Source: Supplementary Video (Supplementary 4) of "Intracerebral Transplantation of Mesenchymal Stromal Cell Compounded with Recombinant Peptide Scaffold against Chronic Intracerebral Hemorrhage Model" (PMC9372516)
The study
The authors combine bone marrow mesenchymal stromal cells with small pieces of a recombinant peptide based on human collagen type I, forming mosaic-like aggregates called CellSaics (about 200–250 µm), and test them in culture and in rat models of chronic brain hemorrhage.

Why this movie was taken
It belongs to the culture tests. CellSaics, apparently the rat version (cells from GFP-transgenic Sprague–Dawley rats), were kept for 52 h in oxygen-glucose deprivation (1% O2, glucose-free medium), then recultured in normal conditions and filmed by time-lapse. Single greyscale panel, apparently transmitted light; no fluorescence is shown. Cells without scaffold are not in this movie. The printed clock (h:min:s) runs from 0:00:00 to 71:30:00; whether zero is the exact start of reculture is not stated. The frame interval is not stated, and some frames are repeats. No scale bar.

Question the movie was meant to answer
What do the CellSaics and their cells do during reculture after oxygen-glucose deprivation?

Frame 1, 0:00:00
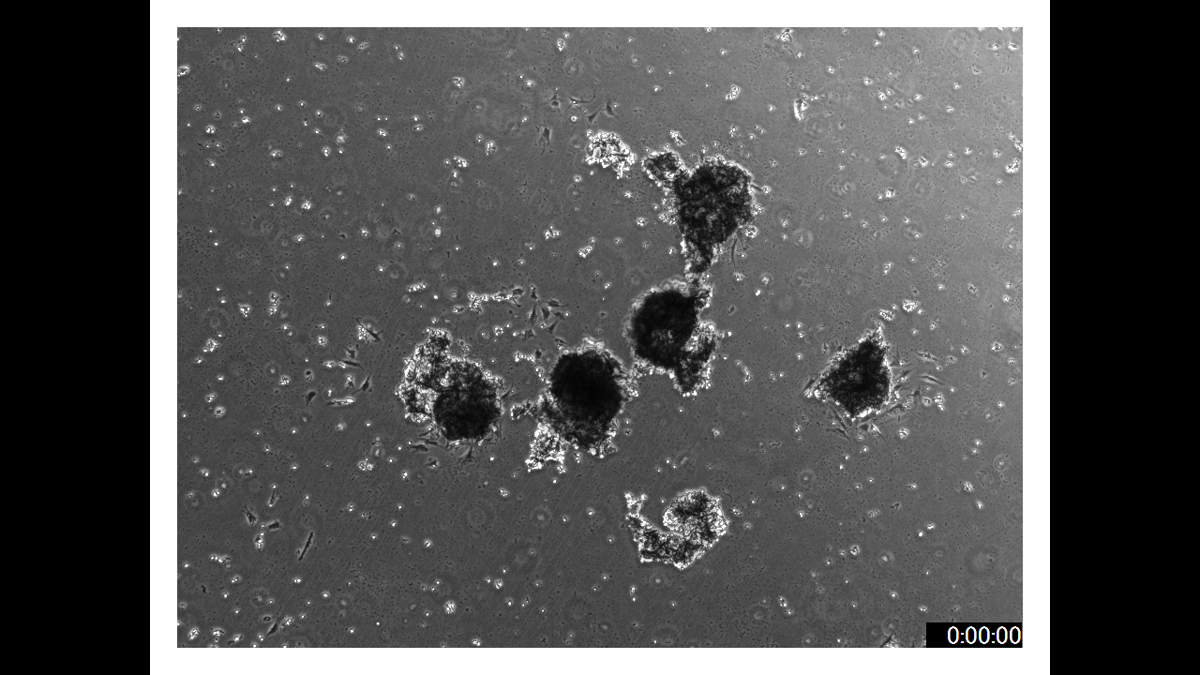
A CellSaic is a small tissue-like aggregate in which bone marrow stromal cells are packed around pieces of collagen-derived peptide. The cells probably grip the peptide through integrins, and the gaps between pieces are thought to let oxygen and nutrients reach the interior. On plastic, healthy stromal cells normally spread into flat spindles, crawl and divide. Here they have been through 52 h with 1% oxygen and no glucose. Stromal cells often tolerate low oxygen by relying on glycolysis, but losing glucose as well removes that fuel. Reculture asks whether enough cells survived in the aggregates to migrate out and repopulate the dish.

At clock zero the culture looks heavily depleted but not dead. Several aggregates remain compact and too thick to transmit much light, so their interior cells cannot be judged. Others have ragged, granular margins, and one mass is loose and open, which could be shed dying cells, exposed peptide or both. Small refractile bodies litter the dish, probably rounded dead cells and fragments. A few thin spindle cells are attached, most clearly fanning out around the isolated angular aggregate, with small groups elsewhere. Their spread shape suggests they are alive, and those beside aggregates probably came from them, though one frame cannot show this.

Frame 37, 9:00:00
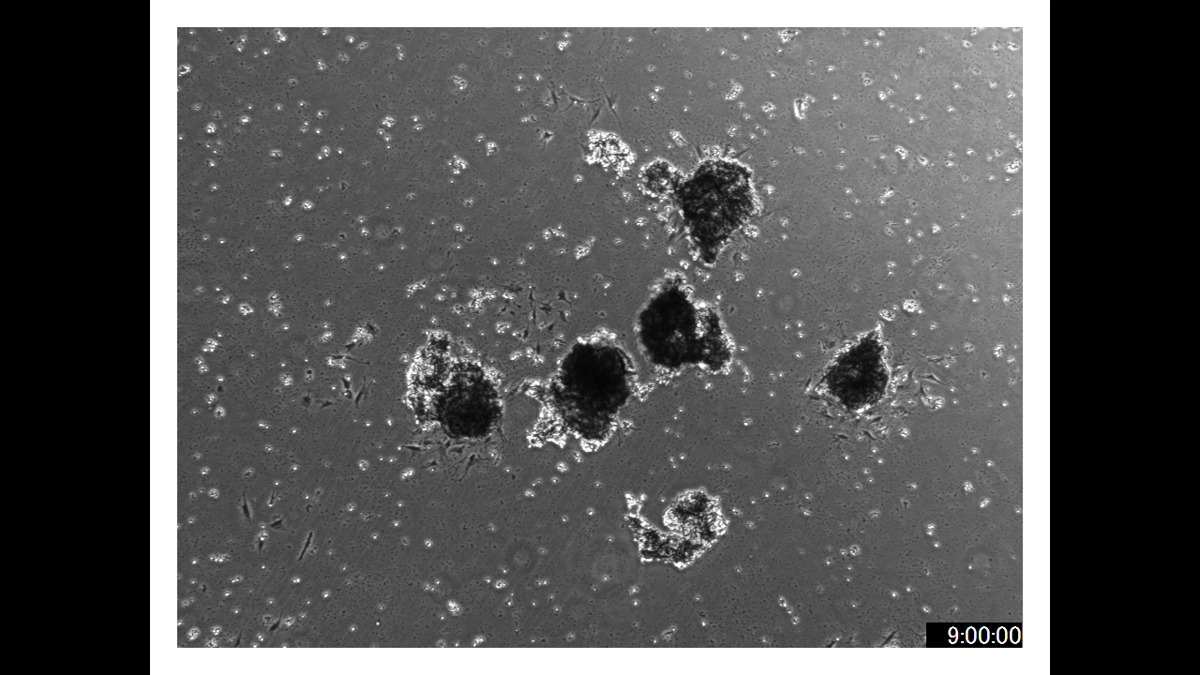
Surviving stromal cells are now moving and pulling, so the aggregates still hold working cells. Spindle cells have increased and spread outward beneath the left-hand aggregate, and short, radially pointing cells now fringe the uppermost one, where few were visible before. Cells around the isolated angular aggregate have also moved farther from its edge. This pattern favours migration out of the CellSaics, with restored glucose and oxygen probably supplying ATP for actin protrusion and new adhesions. Some division is possible, but I cannot identify any here.

The aggregates are also reshaping. The bridge between the upper two thins and parts within the first hours, the upper one's tail draws in and its side lobe rounds up, while its neighbour turns and pulls its ragged flap around. Actomyosin tension on cell-cell and cell-peptide contacts probably drives this, although weak attachment could let aggregates shift passively. The loose, open mass barely changes and sends out no obvious cells, so it probably has few active ones. Most scattered refractile bodies stay rounded, consistent with death.

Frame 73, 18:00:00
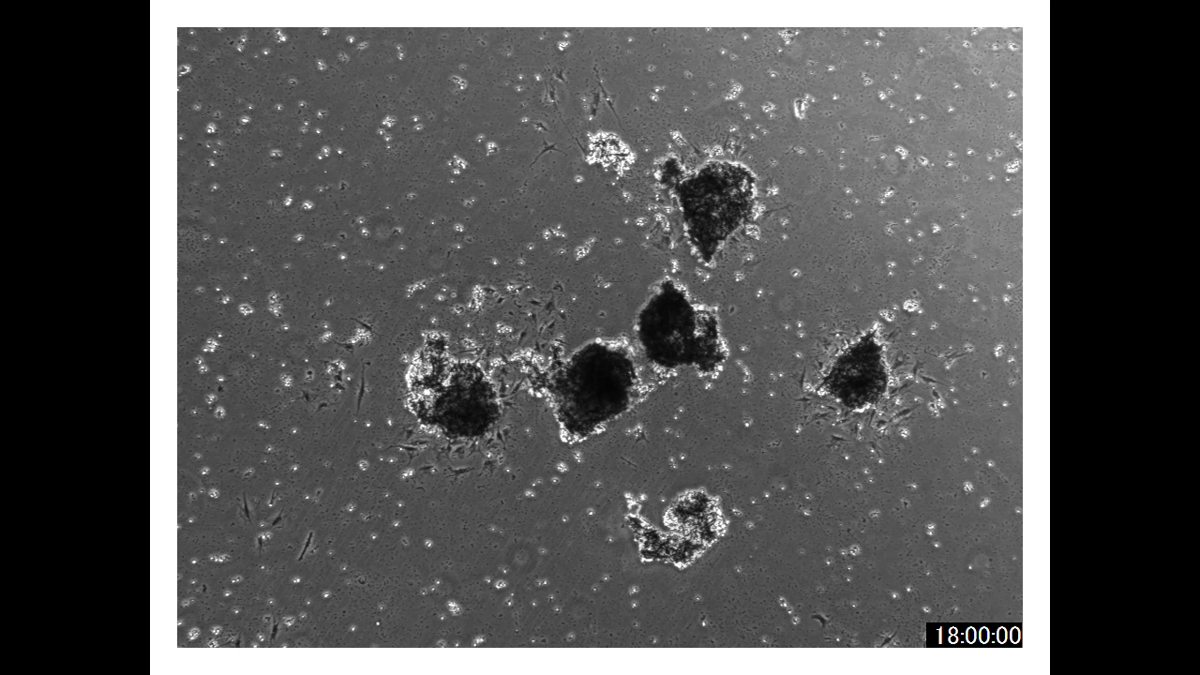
The stromal cells are now proliferating as well as migrating, so some recovered enough to complete a cell cycle. Near the small refractile clump a spread cell rounds at about 9.5 h and leaves two cells by 10 h; another there does the same between 13 and 14 h, and a third divides beneath the left-hand aggregate from about 12.5 h. Rounding, splitting and re-spreading of the pair is the usual course of mitosis. Rounding alone is not enough: one new daughter rounds again at about 12 h and simply flattens by 13.5 h.

The central aggregate is also turning as a body, by roughly 20° in this interval and still slowly at its end. Its ragged flap swings toward the left-hand neighbour, nearly reaching it at 13.5 h, then flips upward within half an hour, leaving only a granular string between them. The lower end draws to a point, and a straight, taut-looking edge runs from it toward the aggregate on the other side. Cells anchored to peptide and to each other, contracting through actomyosin, would explain these shapes, though loosely attached material could also shift.

The uppermost aggregate's side lobe shrinks and darkens, consistent with compaction. Spindle cells extend farther around the isolated aggregate, and those near the clump grow long, thin processes. The loose open mass barely changes, supporting low cellular activity.

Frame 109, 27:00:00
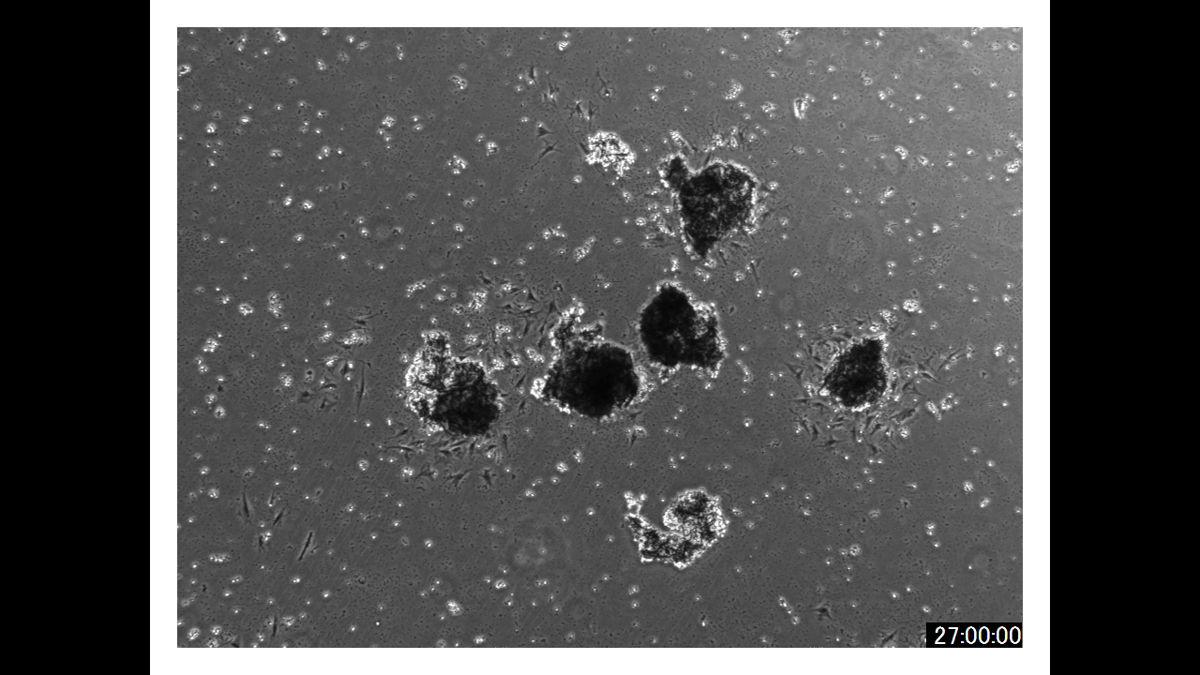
The central aggregate is turning faster as a unit, so its contacts are breaking and re-forming. By about 20 h its granular string no longer reaches the left-hand neighbour. The flap swings away and upright while the pointed lower end rotates toward that neighbour, about 50° in all, mostly before 24 h. Flap and point move together, which fits loss of one anchorage and a pull from the remaining contacts, probably by actomyosin. The straight edge toward the other neighbour also fades, and the aggregate rounds up.

Stromal cells keep colonising the dish by crawling and dividing. Beneath the isolated aggregate, a spread cell rounds at about 19 h, draws out into a two-part body by 19.5 h, and two cells move apart by 21 h. This adds to the fuller halo there, although one division cannot account for it and migration probably supplies most of the cells. Cells also increase beside the left aggregate. Near the small refractile clump, the long processes have shortened as cells change position, typical of crawling cells retracting their trailing ends. The loose open mass stays inert.

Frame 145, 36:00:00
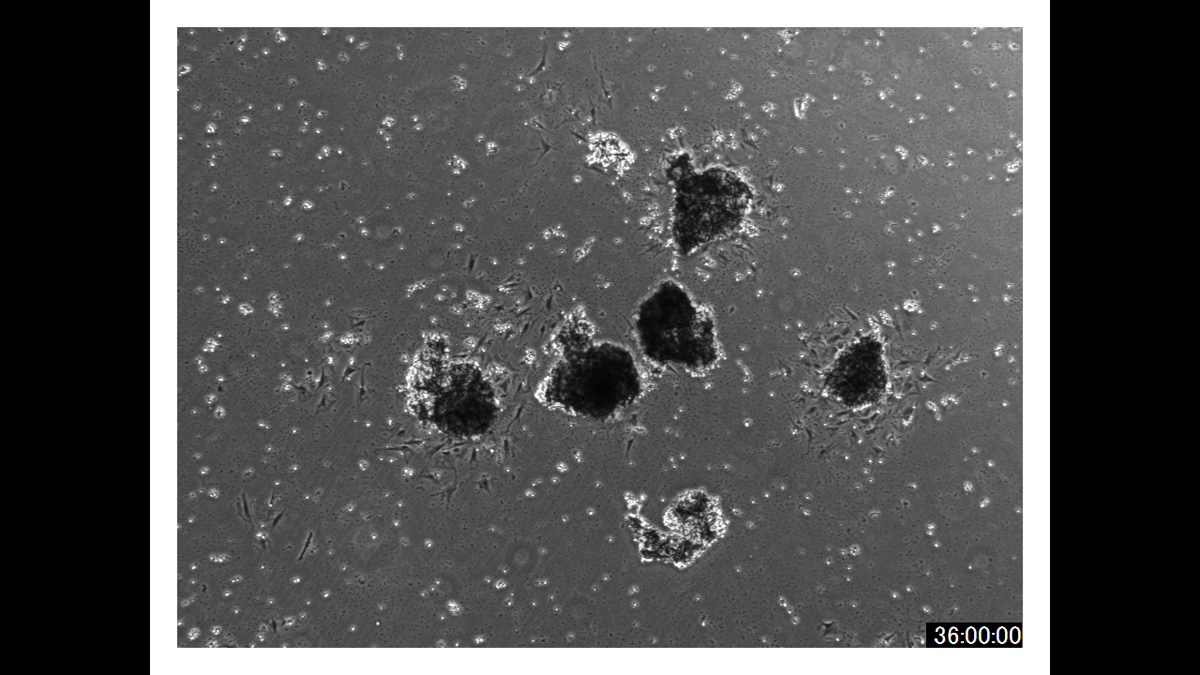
The aggregates are now compacting, and the middle of the chain begins to approach the uppermost aggregate. The central aggregate holds its orientation and draws in its open flap, which becomes shorter, denser and darker. Its upper-right neighbour rounds up as the notch between its main body and side lobe fills. Cells inside are probably tightening cell-cell and cell-peptide contacts through actomyosin, although rearranged peptide pieces could also close the gaps. The uppermost aggregate tilts by about 13°, swinging its lower tip toward a short row of refractile bodies above that neighbour, while from about 31 h the neighbour shifts slightly toward it. Together they narrow the gap by roughly a sixth. This may be a new anchorage, but no continuous bridge is clear.

Spindle cells form a denser, wider halo around the isolated aggregate, and cells between the left and central aggregates lengthen, with one moving out ahead of the group. Sustained outgrowth this long after deprivation points to lasting recovery in these cells. I can identify no clear division in this interval; a cell that brightens at 31 h among debris beside the left aggregate is ambiguous. The loose mass remains inert.

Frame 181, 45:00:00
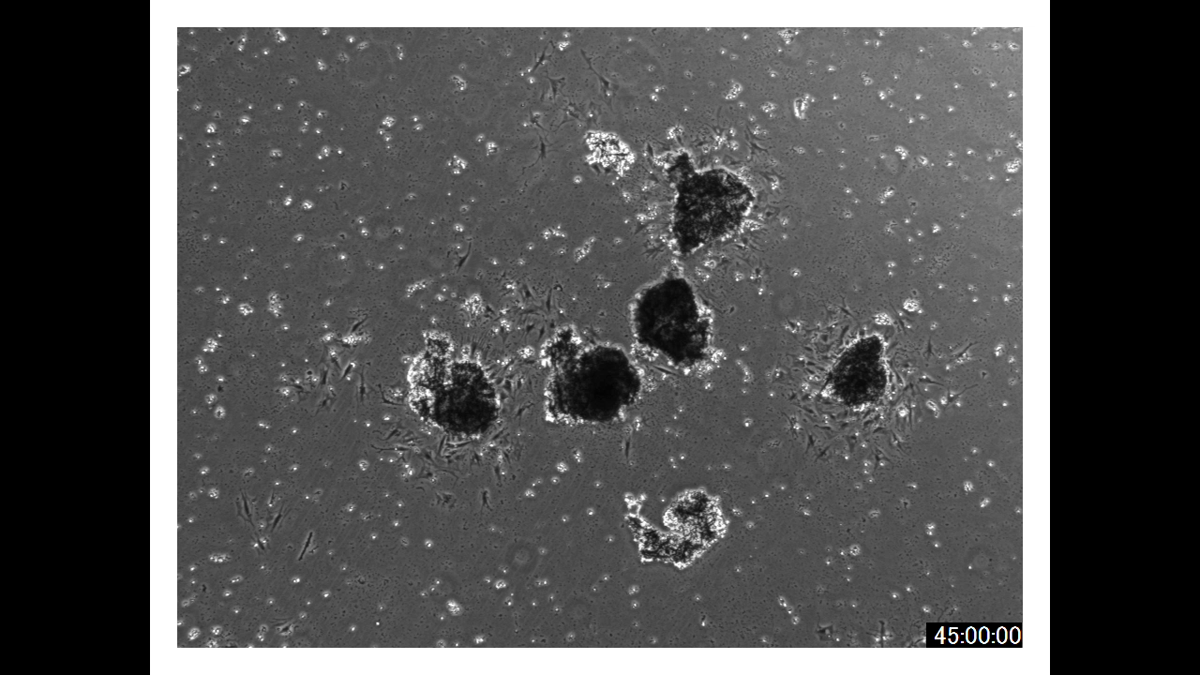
The central aggregate turns again while its upper-right neighbour moves toward the uppermost aggregate, so contacts along the chain are still shifting. The central flap becomes shorter and denser over several hours; then, mostly after 43.5 h, it tips toward the left-hand neighbour while the point that faced that neighbour swings downward and blunts. This is a turn of about 13°, opposite to the earlier one. The upper-right neighbour turns about as far the other way, mostly after 42 h, and travels steadily toward the uppermost aggregate, closing about a quarter of the remaining gap. Opposite turns in adjacent bodies could mean they are pulling on each other through a shared contact, though each could be moved separately by other cells or passively.

The stromal cells are dividing at several sites. Below the left-hand aggregate a spread cell rounds at 38 h, splits by 39 h, and its two daughters flatten and separate. Another divides in the isolated aggregate's halo at about 43.5 to 44.5 h, and a probable third at the edge of the refractile clump near 44.5 h. Crawling continues too: the scout above the left group changes shape repeatedly with little net advance. The halos expand only modestly, and the loose mass stays inert.

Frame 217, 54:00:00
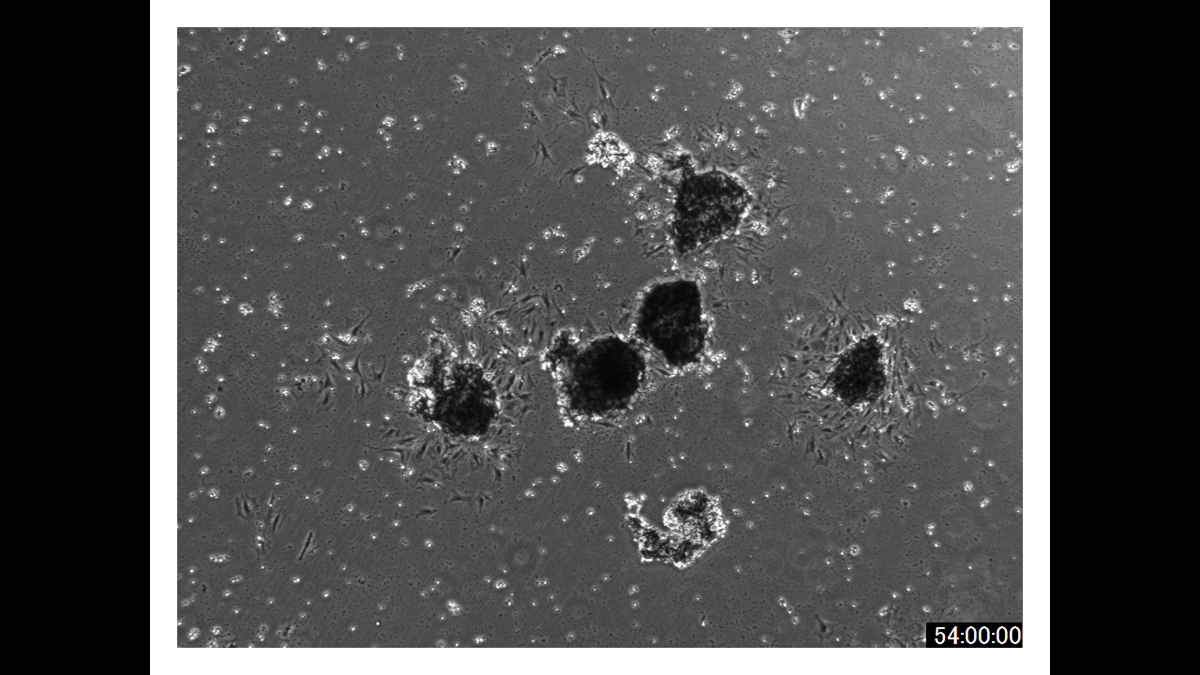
Stromal cells are now reaching between separate masses and still multiplying, while the central aggregate keeps re-anchoring. By about 49.5 h, cells from the left-hand group span to the central aggregate's flap. The aggregate continues its latest turn by roughly 15 to 20°, mostly by 51 h: the flap tips farther toward the left-hand neighbour, the lower corner swings away, and the body moves to near-contact with the upper-right neighbour. The dark core moves away from the left-hand aggregate, so the new strand is not hauling the whole body that way; pull from the other side, or a passive turn, fits better. The upper-right neighbour meanwhile turns somewhat in the opposite sense.

Two divisions are clear. Among the cells above the left and central aggregates one rounds at 49 h and is two by 49.5 h; below the left aggregate another rounds at 50 h and its daughters move apart by 51.5 h. A third is likely beside the left aggregate at 50.5 to 52 h. New cells therefore come partly from division.

Spindle cells also extend from the uppermost aggregate to the small refractile clump, which cells on its far side contact too. The clump barely moves, so it is probably an adhesive foothold. The loose mass stays inert.

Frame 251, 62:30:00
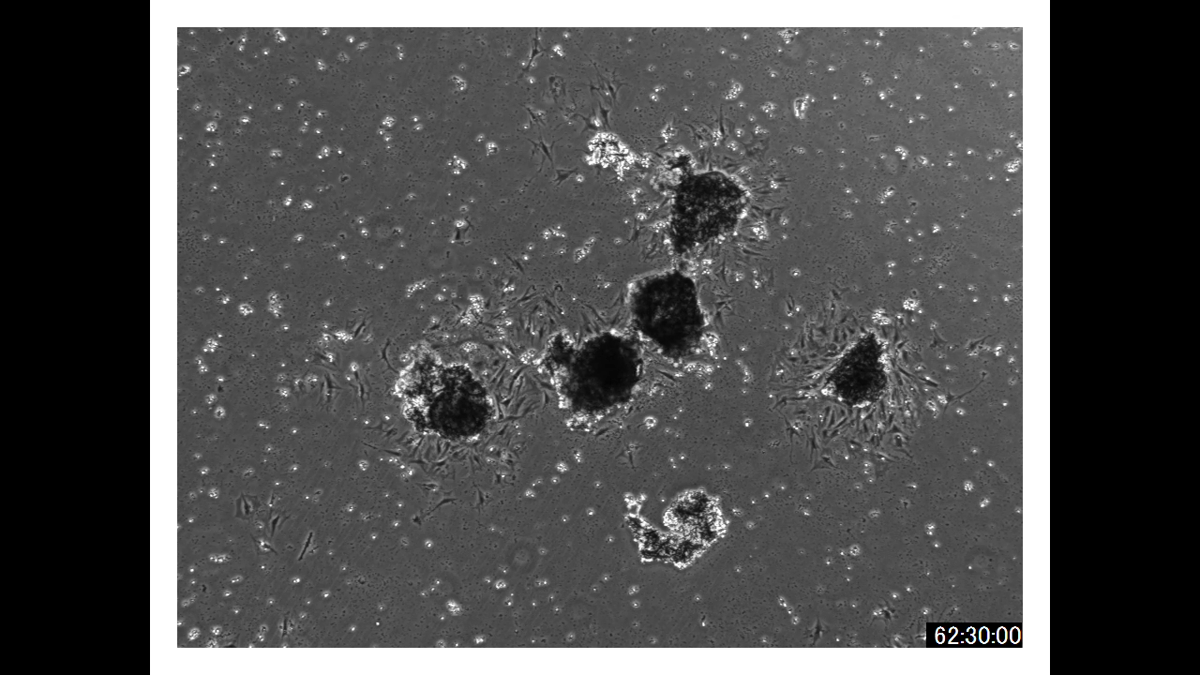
The middle of the aggregate chain makes a second approach toward the uppermost aggregate, while stromal cells fill the ground around it. From about 58 h the central aggregate's upper-right neighbour, which had been nearly still, shifts again, and by 60 h about a quarter of the remaining gap has closed, so its top nearly meets the lower tip across a few refractile bodies. Cells on that side are probably contracting through new contacts, although a bridge is hard to resolve. The central aggregate's turn has largely stopped, though the bright tag at its lower corner draws in.

The left-hand aggregate instead edges away from the central one, turning by less than 10°, and its loose margin rounds up. The cells between those two have thickened into a denser network without pulling the masses together, so contact alone does not mean net traction. Part of the increase is division: just below the left-hand aggregate a long spindle rounds at 58 h, and two cells draw apart by 59 h, while a bright cell against its flank at 57 h is probably also dividing. Spindle cells become clearer beside the central pair, where outgrowth had been sparse, and the isolated aggregate's halo fills in further. The loose mass stays inert.

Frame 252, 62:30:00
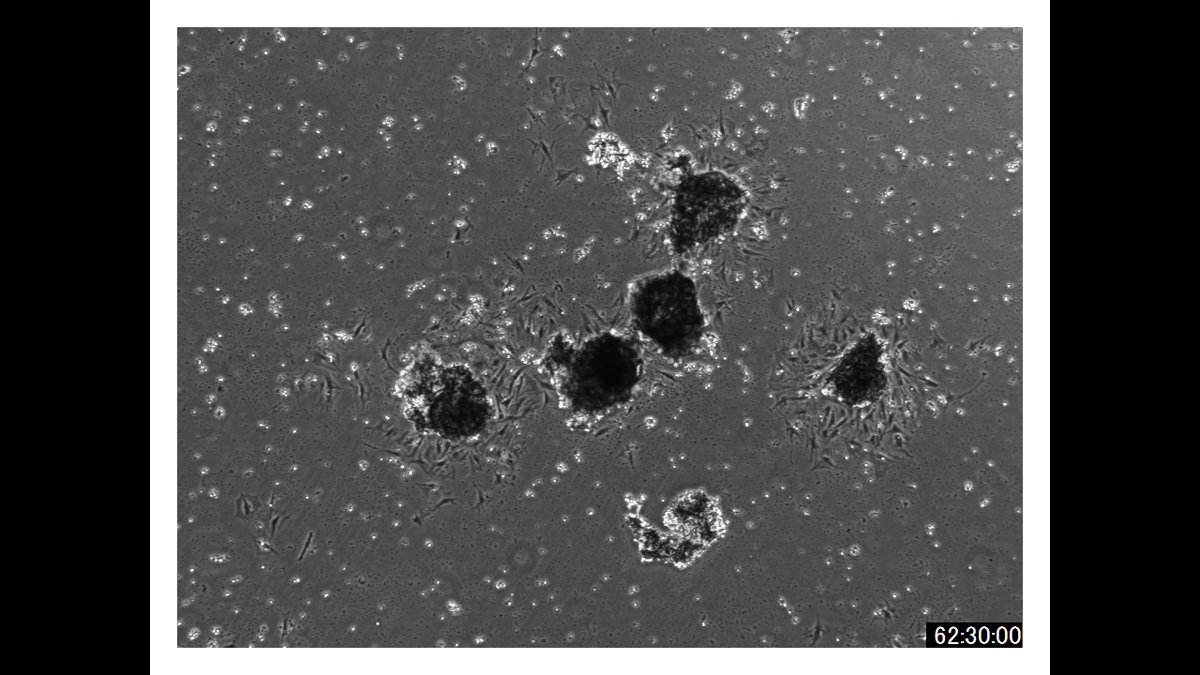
The culture has not advanced: the clock still reads 62:30:00, and every aggregate, spindle cell and refractile body is unchanged, so this is a repeated frame. The stillness therefore says nothing about whether the stromal cells have stopped crawling or the aggregates have stopped pulling. The near-contact between the uppermost aggregate and the one below it, and the cell network between the left-hand and central aggregates, stand as described, and whether either becomes a lasting mechanical link must wait for later time points.

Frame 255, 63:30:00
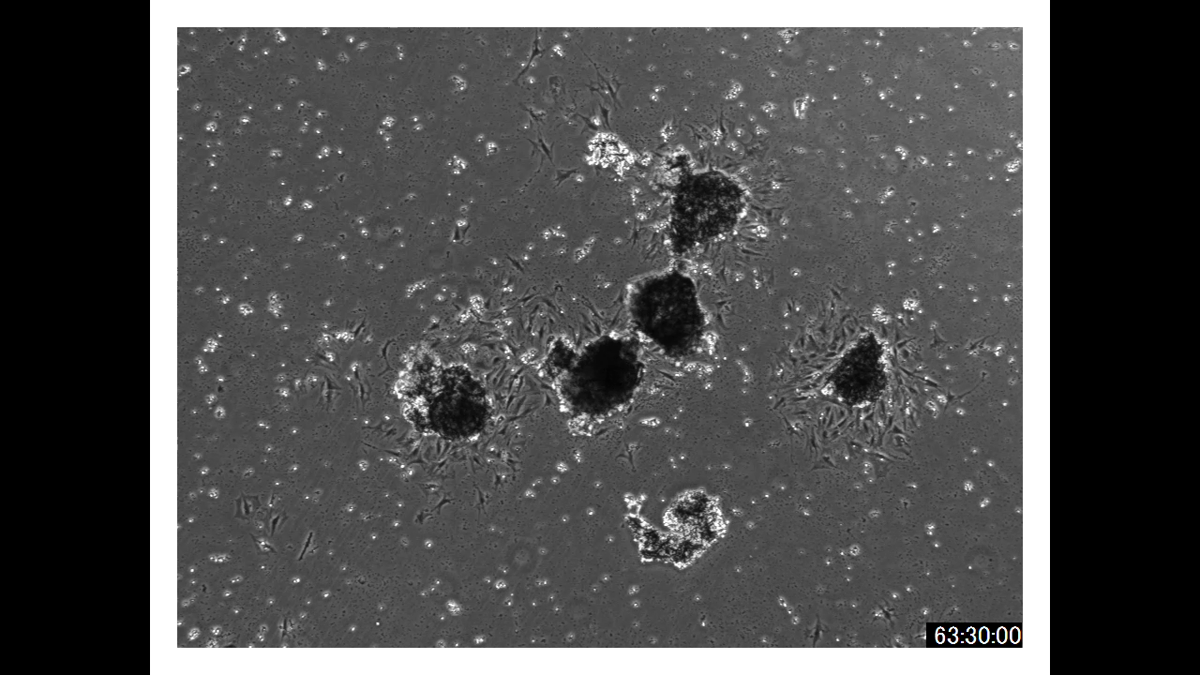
Over this single hour the stromal cells keep adjusting their shape and adhesions, while the aggregates hold their arrangement. Below the central pair, a cell that has pulled itself into a refractile ring re-extends within half an hour into an elongated body. Such rounding can be mitotic, but refractile debris clings to this cell and two separate daughters do not appear, so a transient contraction is equally possible. Below the left-hand group, a cell that was stretched into a long spindle shortens and its outline breaks up, probably because it is retracting one end as it crawls. Elsewhere the spindle cells change only slightly, and the halo around the isolated aggregate gains no obvious ground.

The uppermost aggregate and the one below it remain nearly touching, with no measurable further approach, and the left-hand and central aggregates keep their spacing despite the cell network between them. An hour is short compared with the pace of earlier turns and pulls, so this could be a pause or simply slow movement; it does not show that contraction has stopped. The loose mass is still inert.

